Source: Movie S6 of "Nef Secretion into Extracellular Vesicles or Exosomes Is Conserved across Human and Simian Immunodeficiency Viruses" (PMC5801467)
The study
The authors express GFP-tagged HIV or SIV Nef in cultured human HEK-293 cells, isolate EVs from the culture supernatant, and test whether Nef is in them. They also study EVs from SIV-infected macaques and from infected primary blood cells.

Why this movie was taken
It is part of the physical characterisation of the EV preparations. The sample is total EVs from HEK-293 cells transiently transfected with SIV nef-GFP; companion movies show EVs from mock-transfected and GFP-transfected cells. The supernatant was cleared by centrifugation, passed through a 0.22 µm filter and precipitated with PEG 8000. EVs were diluted in PBS and filmed in a ZetaView nanoparticle tracking instrument. No cells are in view. Single greyscale panel; bright spots are particles in suspension. The instrument counts tracked particles to give concentration and uses their Brownian motion to give diameter. The paper does not say whether scattered light or fluorescence was recorded. No clock or scale bar; frame interval not stated.

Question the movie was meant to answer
How many particles are in this preparation, how do they move, and what size distribution does that motion give?

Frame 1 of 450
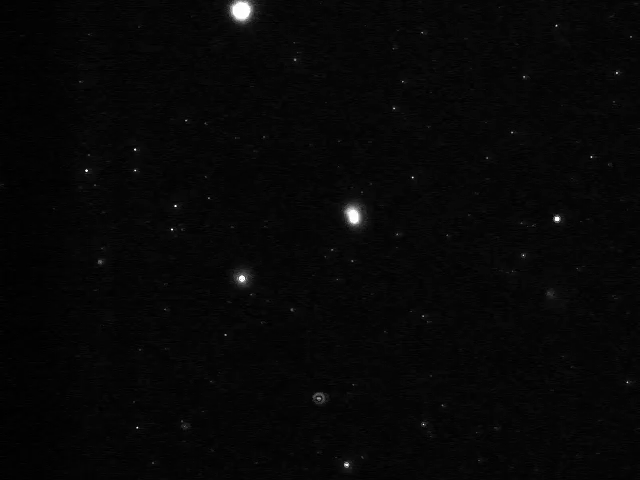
HEK-293 cells making SIV Nef-GFP shed these particles into their medium, and they now drift free in PBS. From other work, cells release small vesicles by two routes: multivesicular endosomes fuse with the plasma membrane and free their internal vesicles (exosomes), or the plasma membrane itself buds outward. Nef is N-terminally myristoylated and binds the inner face of membranes, so it could be carried inside either kind. Water molecules striking a vesicle make it wander, and smaller vesicles wander faster; the experiment will use that wandering to calculate hydrodynamic diameter, and counts to give concentration.

At this moment the suspension is dilute and very uneven: many dozens of faint, well-separated particles share the field with a handful of far brighter ones. If this is scattered light, which rises very steeply with size, the faint majority are probably single small vesicles. The brightest probably exceed what a 0.22 µm filter should pass, so they may be vesicles or protein clumped during PEG precipitation; the elongated one could be two particles touching or overlapping. Glare exaggerates their size, and the ringed particle lies out of focus. One frame shows no motion, and brightness here cannot tell which particles contain Nef.

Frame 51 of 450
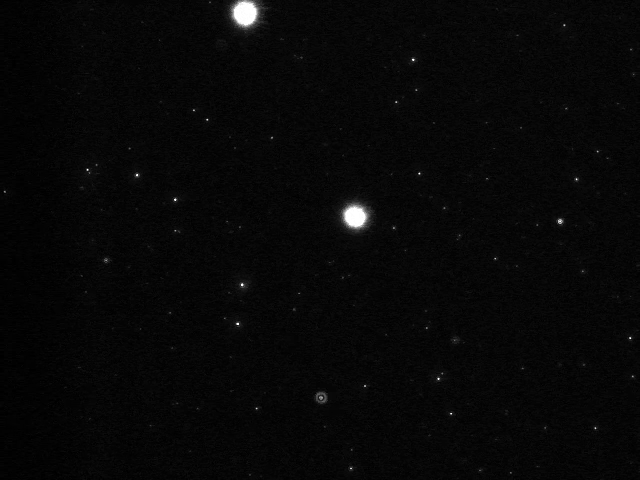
Brownian motion is now visible, and it separates the particles roughly as their brightness suggested. The very bright central and upper particles and the ringed one have moved less than 1% of the field's width, while faint points that can be followed have typically moved about 1.2%, the farthest over 2%. Water collisions displace a small vesicle more because it meets less viscous drag, so this supports reading the faint majority as smaller vesicles. About three-quarters of the particles, faint and bright alike, share a slight sideways shift, probably bulk drift, which must be subtracted before motion gives diameter.

Roughly half of the particles can no longer be followed and others become visible, probably by diffusing through the thin illuminated, focused layer, while the overall count stays near a hundred.

The central particle is round in some frames and elongated in others, and its brightness rises and falls from one frame to the next. No second particle separates from it, so my overlap idea is weaker; a tumbling, irregular aggregate is likelier, though glare can hide its shape. Nothing visibly fuses or clumps, suggesting any aggregates formed before filming.

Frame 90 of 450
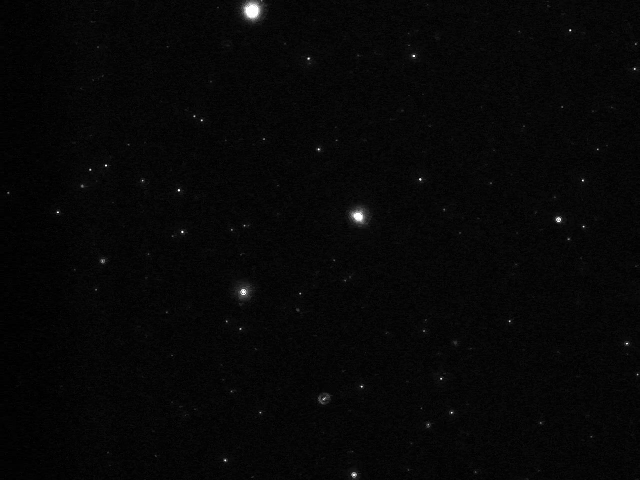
The larger particles are probably rotating as well as wandering, and this interval shows it well. The ringed particle nearly vanishes, then returns almost in its former place with a similar ring and an oblique, streaked core. Diffusing out of focus and back should have changed its ring, so an irregular aggregate turning and scattering less light toward the camera fits better. The central particle again dims and recovers within a frame or two, and the large particles do so independently, which argues against a flickering beam. Such flicker favours scattered light over GFP fluorescence, without proving it.

Two slower changes accompany this. The particle lower left of centre recovers from a long dim spell and regains its halo, while the upper one fades to about a third of its brightness. These lasting changes fit movement through the illuminated layer better than tumbling; growth need not be involved. Both travel as far as many fainter vesicles, so brightness is only a rough guide to size.

The shared drift persists weakly: about two-thirds of the particles shift the same sideways way, clearest on the left and in the middle of the field. Faint vesicles keep exchanging through the observed layer at similar density, with no visible fusion.

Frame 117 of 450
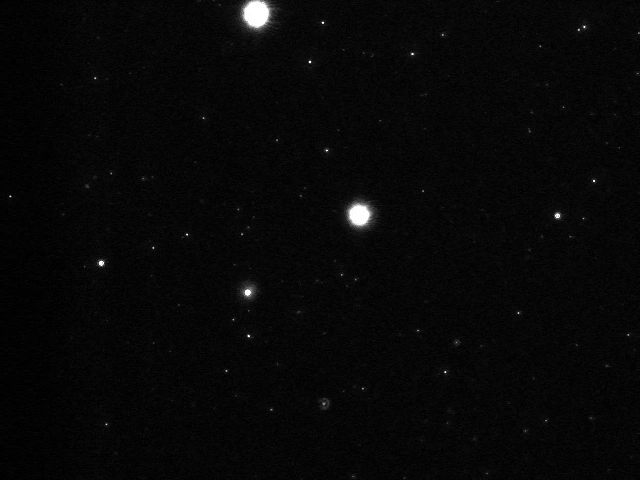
Every particle makes an abnormally long step at the very start of this interval, between frames 90 and 91. Small vesicles that had been moving in short steps jump about five times farther at once, and some can no longer be matched. Different directions rule out a simple jolt of the field, so time was probably left unrecorded there: the displacement equals roughly thirty frames of ordinary diffusion. Counting it as one frame would inflate diffusion and make diameters look too small.

Because of that jump, net travel hardly separates faint particles from bright ones here; both typically end about 0.9% of the field's width from their start. A common sideways component in the jump and afterwards, shared by about two-thirds of particles, fits continuing weak drift.

Within the recorded frames, the largest particles keep rotating. The central one elongates one way, then differently, then flares into a round, saturated disc with little travel, fitting a tumbling irregular aggregate better than growth or two vesicles passing. The ringed particle fades and recovers in place. A dim particle far to its left flares repeatedly while staying within about 0.5% of the field's width, so abrupt brightening is not arrival or growth. Nothing visibly fuses.

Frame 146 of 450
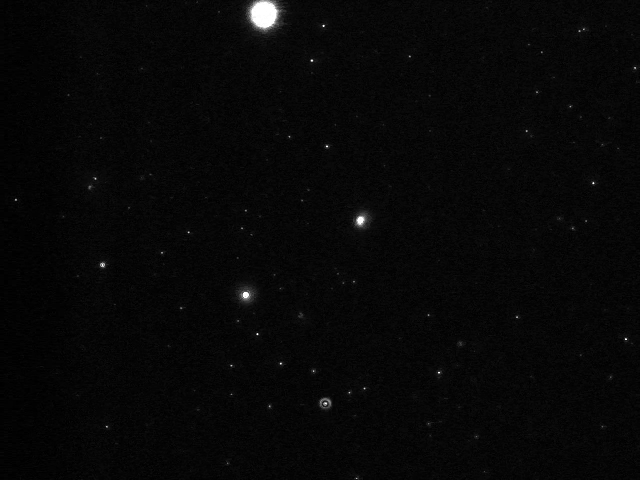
The largest particles keep tumbling, while this interval warns against judging size from one displacement. The upper particle, among the brightest, travels about 1.2% of the field's width almost entirely in one direction, farther than the typical faint vesicle (about 0.8%), although the most mobile tenth cover 2% or more. Random steps sometimes add up this way, and weak drift helps, so reliable diameters need mean squared displacement over many steps. The sideways drift gains support: about seven in ten particles shift the same way, clearly so on the left and in the middle of the field, while on the right the sideways directions balance. That pattern suggests a slow flow that differs from place to place.

The central aggregate goes from saturated disc to elongated body, back to disc and down again, almost in place. The particle far to its right fades and stays faint nearby, by turning or by leaving focus or the illuminated layer rather than breaking up. Two faint vesicles briefly lie side by side, then only one is visible; the other may have changed depth or dimmed, so this is not evidence of fusion.

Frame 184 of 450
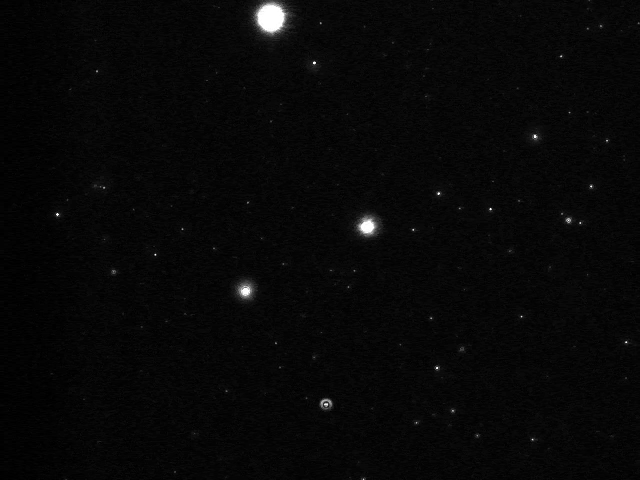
The central particle now looks like two bodies stuck together. As it turns, it goes from a round disc to a clear two-lobed outline shortly before the current frame, then closes up again, with no second particle leaving. That sharpens the tumbling-aggregate idea and weakens chance overlap further. Two EVs or protein clumps joined before filming would fit. Its displacement, about 1.2% of the field's width, is real wandering plus drift rather than a hop of its centre between lobes.

The ringed particle fades and recovers repeatedly almost in place. The particle far to the right of centre, which faded earlier, brightens repeatedly, so it had not broken up.

Between frames 180 and 181 all the particles again take one abnormally long step, in different directions and about five times the usual length. It comes exactly 90 frames after the first such jump, so the recording was probably made in short blocks with unrecorded pauses.

The upper particle advances about as far as a typical faint vesicle over the interval, so no special flow around it is needed. About seven in ten particles again shift the same sideways way, supporting weak drift. Some faint vesicles are lost and others appear, consistent with exchange through the observed layer, though the jump also breaks some tracks.

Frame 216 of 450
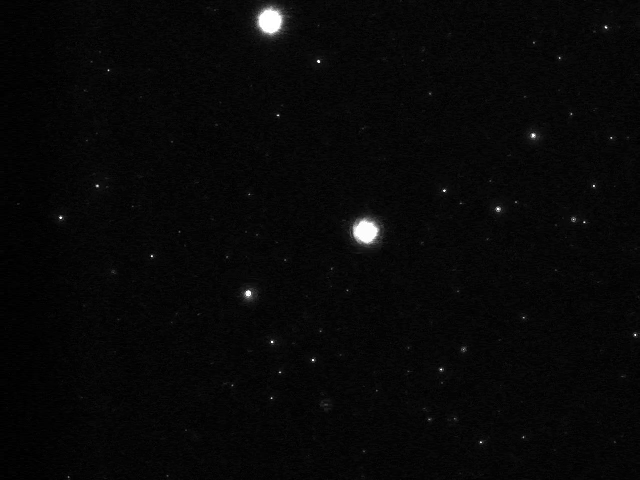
The central aggregate keeps tumbling, lengthening in several directions before flaring into a round disc, with modest travel. No clear two-lobed outline reappears, so its two-body structure remains likely but unconfirmed. The ringed particle fades, flashes back and fades again almost in place, as expected if it too is turning.

Below the centre, two faint vesicles brighten gradually while moving less than 1% of the field's width and another appears nearby. One rises several-fold over about thirty frames, far slower than the flicker of the large bodies, so it has probably diffused toward best focus. That supports exchange through the observed layer rather than growth or new release, since no cells are present.

The upper particle moves only about 0.4% of the field's width, so its earlier runs were probably chance steps added to drift. About two-thirds of the particles shift the same sideways way, with the rest opposing, as expected when a weak drift lies beneath larger Brownian steps. That drift would have to be subtracted before their motion gave reliable diameters.

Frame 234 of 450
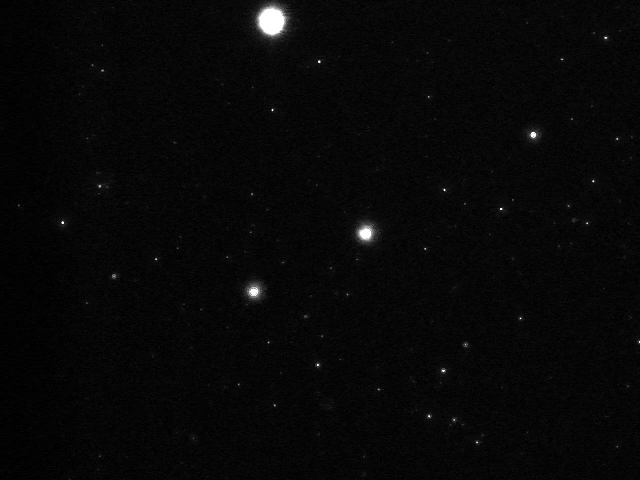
The largest particles keep turning in place while the small vesicles diffuse around them. The central aggregate dims, elongates obliquely, closes up, flares once more and dims again, ending close to where it began; two lobes still do not resolve. The ringed particle gives firmer evidence for rotation: its faint, streaked core becomes a clear ring with a central spot, then nearly vanishes, while the ring's diameter barely changes. A large change in depth should have widened or narrowed that ring.

Net travel still overlaps between bright and faint particles. The bright particle lower left of centre wanders about 0.8% of the field's width, while the typical faint vesicle covers about 0.7% and the most mobile exceed 1.1%. Random walks can double back, so a short net path does not make a vesicle large.

About seven in ten particles end displaced the same sideways way, by an average shift that matches the drift seen earlier. It is small beside their individual steps, which is why single tracks look mixed. Density looks similar, and nothing visibly fuses.

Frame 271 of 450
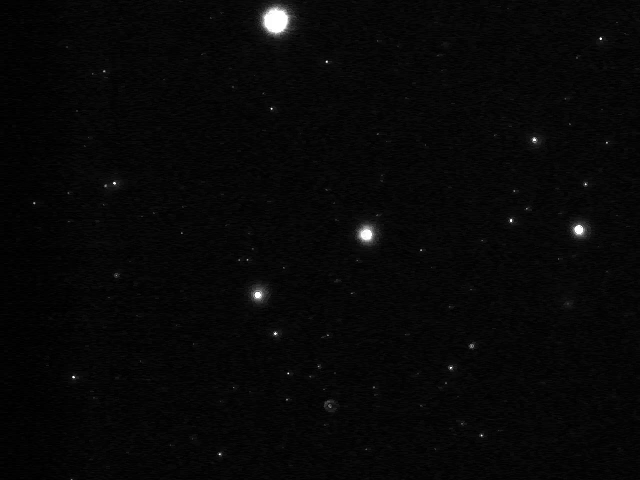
A large particle far to the right has probably moved into best focus and brighter illumination. It starts as a faint ringed blur, then sharpens abruptly and brightens about twentyfold until it has a broad halo, while moving only about 1.5% of the field's width. This lasting rise differs from the frame-to-frame flicker of tumbling aggregates, although a slower change of orientation remains possible. A small neighbour stops being visible beside it, but only after the brightening began, so fusion is not needed; glare or a change in depth could hide it.

The central aggregate tumbles within about 0.5% of the field's width, and late in the interval its outline again splits into two lobes, once drawn out more than twice as long as wide. No second body leaves. This return of the two-lobed shape strengthens the idea of two joined bodies. The ringed particle recovers its ring and core in place.

At the last step, from frame 270 to 271, all the particles jump again, about four to five times their usual step and in different directions. It is the third such jump, each 90 frames after the last, so an unrecorded pause is the likeliest cause; it would bias diameters if treated as one frame.

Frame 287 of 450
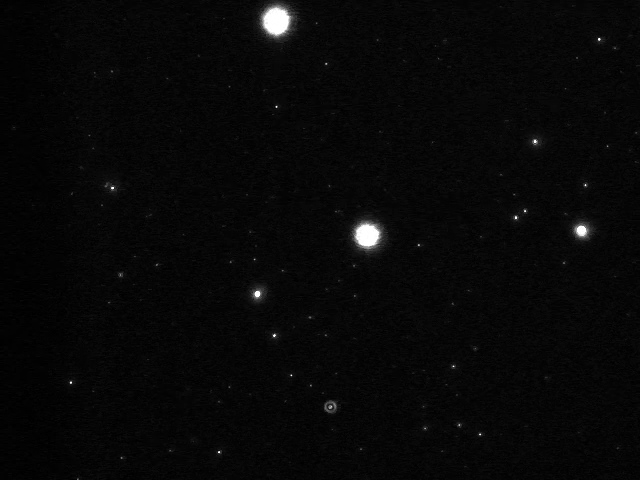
The central aggregate continues to look like two joined bodies. Early on it shows a small lobe against a larger one, then lies crosswise, closes up and finally flares into a saturated disc, all within about 0.5% of the field's width. Tumbling of a lopsided pair fits; glare still prevents proof.

On the right, two small vesicles wander closer, from about 3.1% to 1.8% of the field's width apart, but both remain distinct. The fainter one brightens severalfold well before their closest approach, so neither contact nor fusion explains it. Independent Brownian steps are enough.

The far-right particle that brightened last time stays bright, favouring a lasting move into focus or illumination over brief flicker. Conversely, a small ringed particle below it fades, probably leaving that layer. A broad blur nearby disappears, flashes back strongly in almost the same place, is lost and returns faintly before vanishing again: probably a large, out-of-focus aggregate rotating, which could be counted repeatedly if its track breaks.

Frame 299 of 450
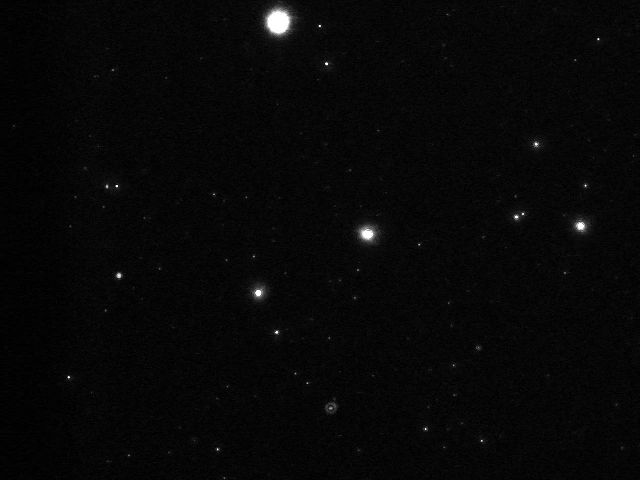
Small particles flicker almost as the large ones do, and a compact one far to the left shows why that matters for counting. It brightens and dims repeatedly while shifting almost nothing, so a rise in its light need not mean that it has diffused into focus. Turning of a slightly irregular particle is the simplest explanation, with small changes in depth possible. Others fade nearly in place, including one below the upper particle, and exchange through the observed layer may still account for some of these losses.

Two close pairs show independent Brownian steps. On the left, a vesicle with a faint close companion becomes two clear points whose spacing grows from about 0.9% to 1.4% of the field's width. Both were already present, so this is probably separation rather than one vesicle splitting. The pair on the right closes from about 1.8% to 1.1% but stays distinct, so there is still no fusion; tracking could confuse such neighbours.

The central aggregate shrinks, lengthens obliquely and ends dimmer, while the ringed particle dims and recovers in place with its ring size unchanged. The bright particle lower left of centre flares and subsides almost in place, fitting rotation better than growth.

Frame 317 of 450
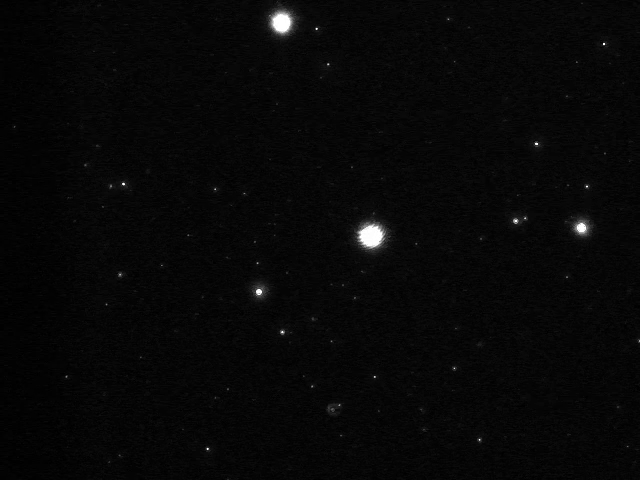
The right-hand pair now gives the clearest test for fusion, and fails it. The two vesicles close to about 0.75% of the field's width, nearly one small image apart, stay near that spacing for several frames while the fainter one swings partly round the other, then part to about twice that distance. Both remain visible, so they probably pass by independent Brownian steps without sticking; they may also lie at different depths.

The ringed particle brightens and fades repeatedly in place while a faint vesicle beside its rim stays visible. Fluctuating illumination should have affected both, so this strengthens rotation of an irregular aggregate. The vesicle stays close as it shifts around the rim; chance proximity or loose attachment could explain this.

The central aggregate flares, contracts, lengthens obliquely, then returns to a saturated disc, as expected from continued tumbling. The particle far to the left first brightens further, then dims and partly recovers without moving, so its light keeps fluctuating and no lasting loss of focus is needed. Below centre, one small vesicle sharpens while another fades, continuing apparent exchange in depth.

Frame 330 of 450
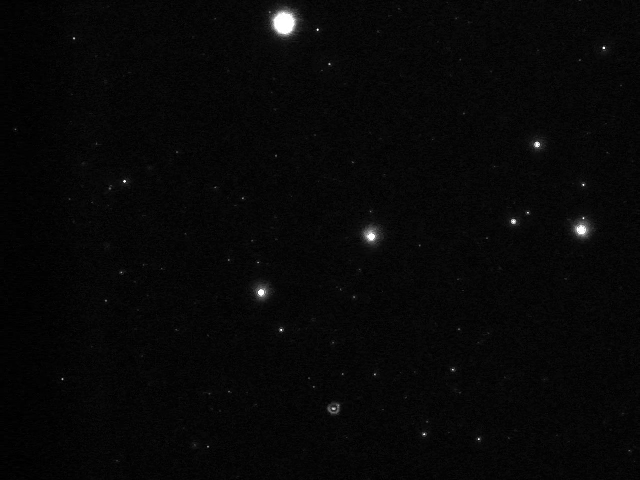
The two vesicles in the right-hand pair keep diffusing apart, from about 1.5% to 2.6% of the field's width, so their near meeting left no attachment. The fainter one briefly dims almost to invisibility and then returns, another sign that single-frame brightness is unreliable. A small vesicle also emerges from the glare of the large far-right particle and stays just outside its bright disc. I cannot show it is the neighbour lost earlier, but it makes glare or a depth change a better explanation for that loss than fusion.

Below centre, a faint blur sharpens into a bright point with little travel, and a new vesicle becomes visible at upper left. A bright vesicle at lower left fades almost in place. Exchange through the observed layer probably runs both ways, with flicker adding some false arrivals and losses.

The central aggregate elongates in different directions, rounds up, then shrinks sharply with almost no net travel, while the ringed particle fades and returns with ring and core restored. Tumbling still explains both. The particle above the right-hand pair brightens in place, through rotation or illumination rather than growth.

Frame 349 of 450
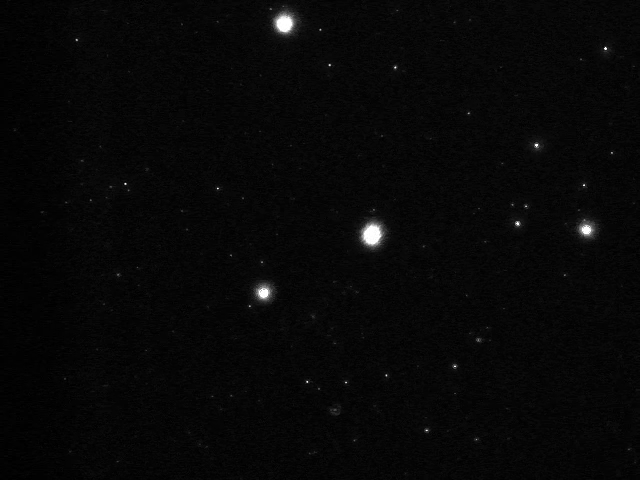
About two-thirds of the particles that can be followed, bright and faint, share a small sideways shift, so the weak bulk drift continues. The rest oppose it, as superimposed Brownian motion would allow. One vesicle below centre advances nearly 2% of the field's width the same way; chance steps plus drift could produce that run, which would inflate apparent diffusion unless corrected.

Exchange in depth probably continues. A vesicle right of the upper particle gradually emerges and stays bright, and the small one beside the far-right particle remains just outside its rim. It keeps nearly its own place while the large particle drifts past it, so it looks like a neighbour rather than an attached body. A broader, ringed blur appears at lower right and hardly moves, probably a larger, defocused particle.

The central aggregate flares and lengthens without travelling. The ringed particle stays bright as nearby small vesicles dim, then fades and partly recovers, favouring rotation over shared illumination changes. The particle above the right-hand pair loses its recent brightening in place, so growth is unnecessary. The pair itself separates slightly further, to about 3% of the field's width.

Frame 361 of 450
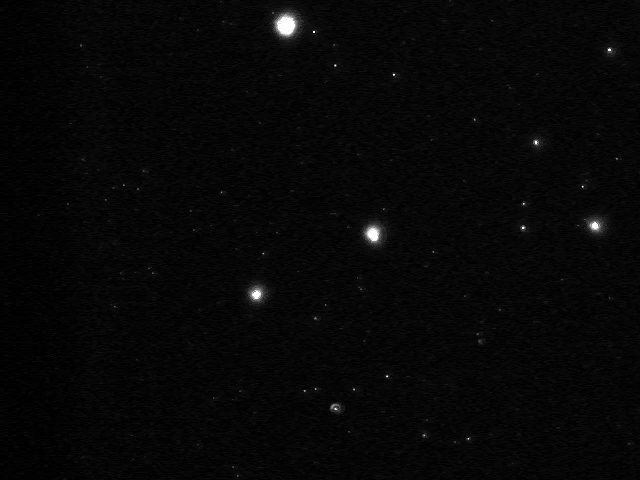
The particles' motion changes abruptly at the end of this interval. Up to frame 360, those that can be followed take short steps. Then all of them step several times farther at once, including a small one right of the upper particle, the bright one lower left of centre and the large far-right one. They go in different directions, so bulk flow is a poor explanation; unrecorded time, letting about thirty frames of Brownian steps accumulate, fits better. This is the fourth such jump, and they come exactly 90 frames apart, so the recording is probably several short blocks joined together. Treating each jump as one frame would inflate apparent diffusion and make diameters look too small.

The ringed particle brightens with ring and core, nearly vanishes, then returns almost in place, while the central aggregate contracts, flares and ends lopsided. Both still fit rotation. The right-hand pair stays about 3% of the field's width apart, then widens to 3.7% at the jump. The faint vesicle beside it is also lost there; it may have changed depth, but identities across the pause are not certain.

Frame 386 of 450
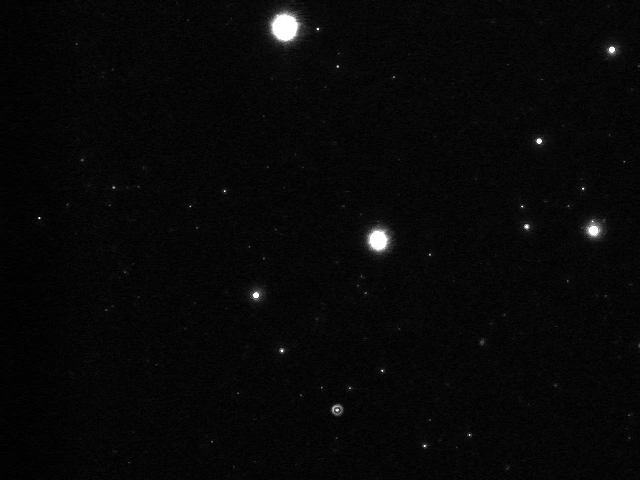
The central aggregate now moves as a whole as well as tumbling. It goes from a lopsided body to a broad saturated disc, then shifts late while remaining a disc, ending about 1% of the field's width from its start. A hop between lobes could add to this, but real diffusion and drift probably contribute, so its earlier near-stillness was partly chance.

Several small vesicles probably enter best focus. One left of the ringed particle becomes visible midway and strengthens, while a faint one at the far left sharpens with little travel. A small neighbour also emerges again beside the far-right particle, still separate, further weakening fusion.

The ringed particle nearly vanishes, then regains its ring and core almost in place, again fitting rotation. The right-hand pair wanders back from about 3.7% to 3.2% of the field's width, so its earlier parting was not steady separation.

Steps return to their usual short length, with no repeat of the abrupt jump. They point in many directions, yet about two-thirds of the particles end displaced the same sideways way, so the weak common drift continues beneath the Brownian motion.

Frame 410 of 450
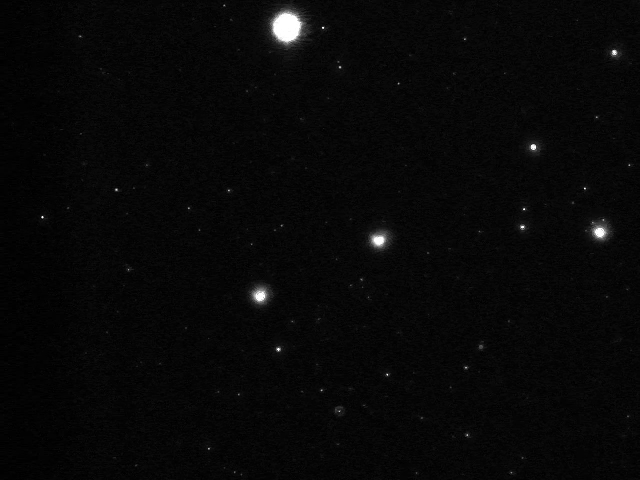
The central aggregate keeps tumbling and again shows signs of being two joined bodies. It goes from disc to a lopsided, notched outline, rounds up and broadens, then contracts into two unequal lobes, with modest travel. Recurrence of this shape makes chance overlap less likely, though glare still hides the junction.

The ringed particle keeps flickering at first, then about midway drops to a much lower level, from which it flashes back only partly. Its image also becomes more compact than before, while its position hardly changes. Rotation explains the flashes, but this longer dimming with a changed ring probably includes a change in depth. The bright particle lower left of centre flares, subsides and flares again, so growth is unnecessary.

The large far-right particle wanders about 0.9% of the field's width while small points near its rim keep nearly their own places, suggesting neighbours rather than attached vesicles. The right-hand pair remains two separate particles. Below centre, one vesicle is lost from view and another appears. About three-quarters of the particles shift the same sideways way, which supports the weak common drift; the opposing minority is what Brownian motion would give.

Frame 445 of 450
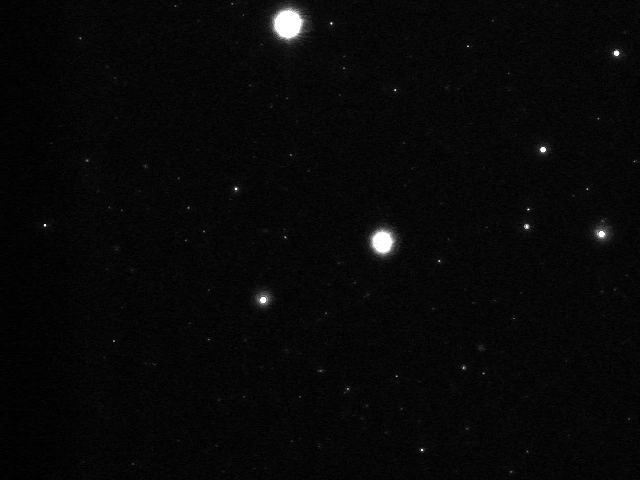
The central aggregate again gives a clear view of a tumbling two-body structure. Two lobes lie crosswise, merge into a disc, reappear in other orientations with unequal sizes, then flare into a saturated disc, all within about 0.6% of the field's width. Two joined EVs or protein clumps now look likely, though glare hides the junction.

The ringed particle grows dimmer overall, but not smoothly: it flashes back several times in the first half, then stays a faint, compact spot that still comes and goes in the same place. Rotation explains the flashes. The long decline suggests that it is also moving toward the edge of the observed or illuminated layer, though it has not clearly left. Exchange continues elsewhere: below centre a bright vesicle is lost, while right of centre a faint one sharpens and stays bright as it wanders.

The right-hand pair stays roughly 2.7% of the field's width apart. About seven in ten particles shift the same sideways way, so weak drift is supported again and should be subtracted before sizing. I see no fusion, and these images cannot show which particles carry Nef.

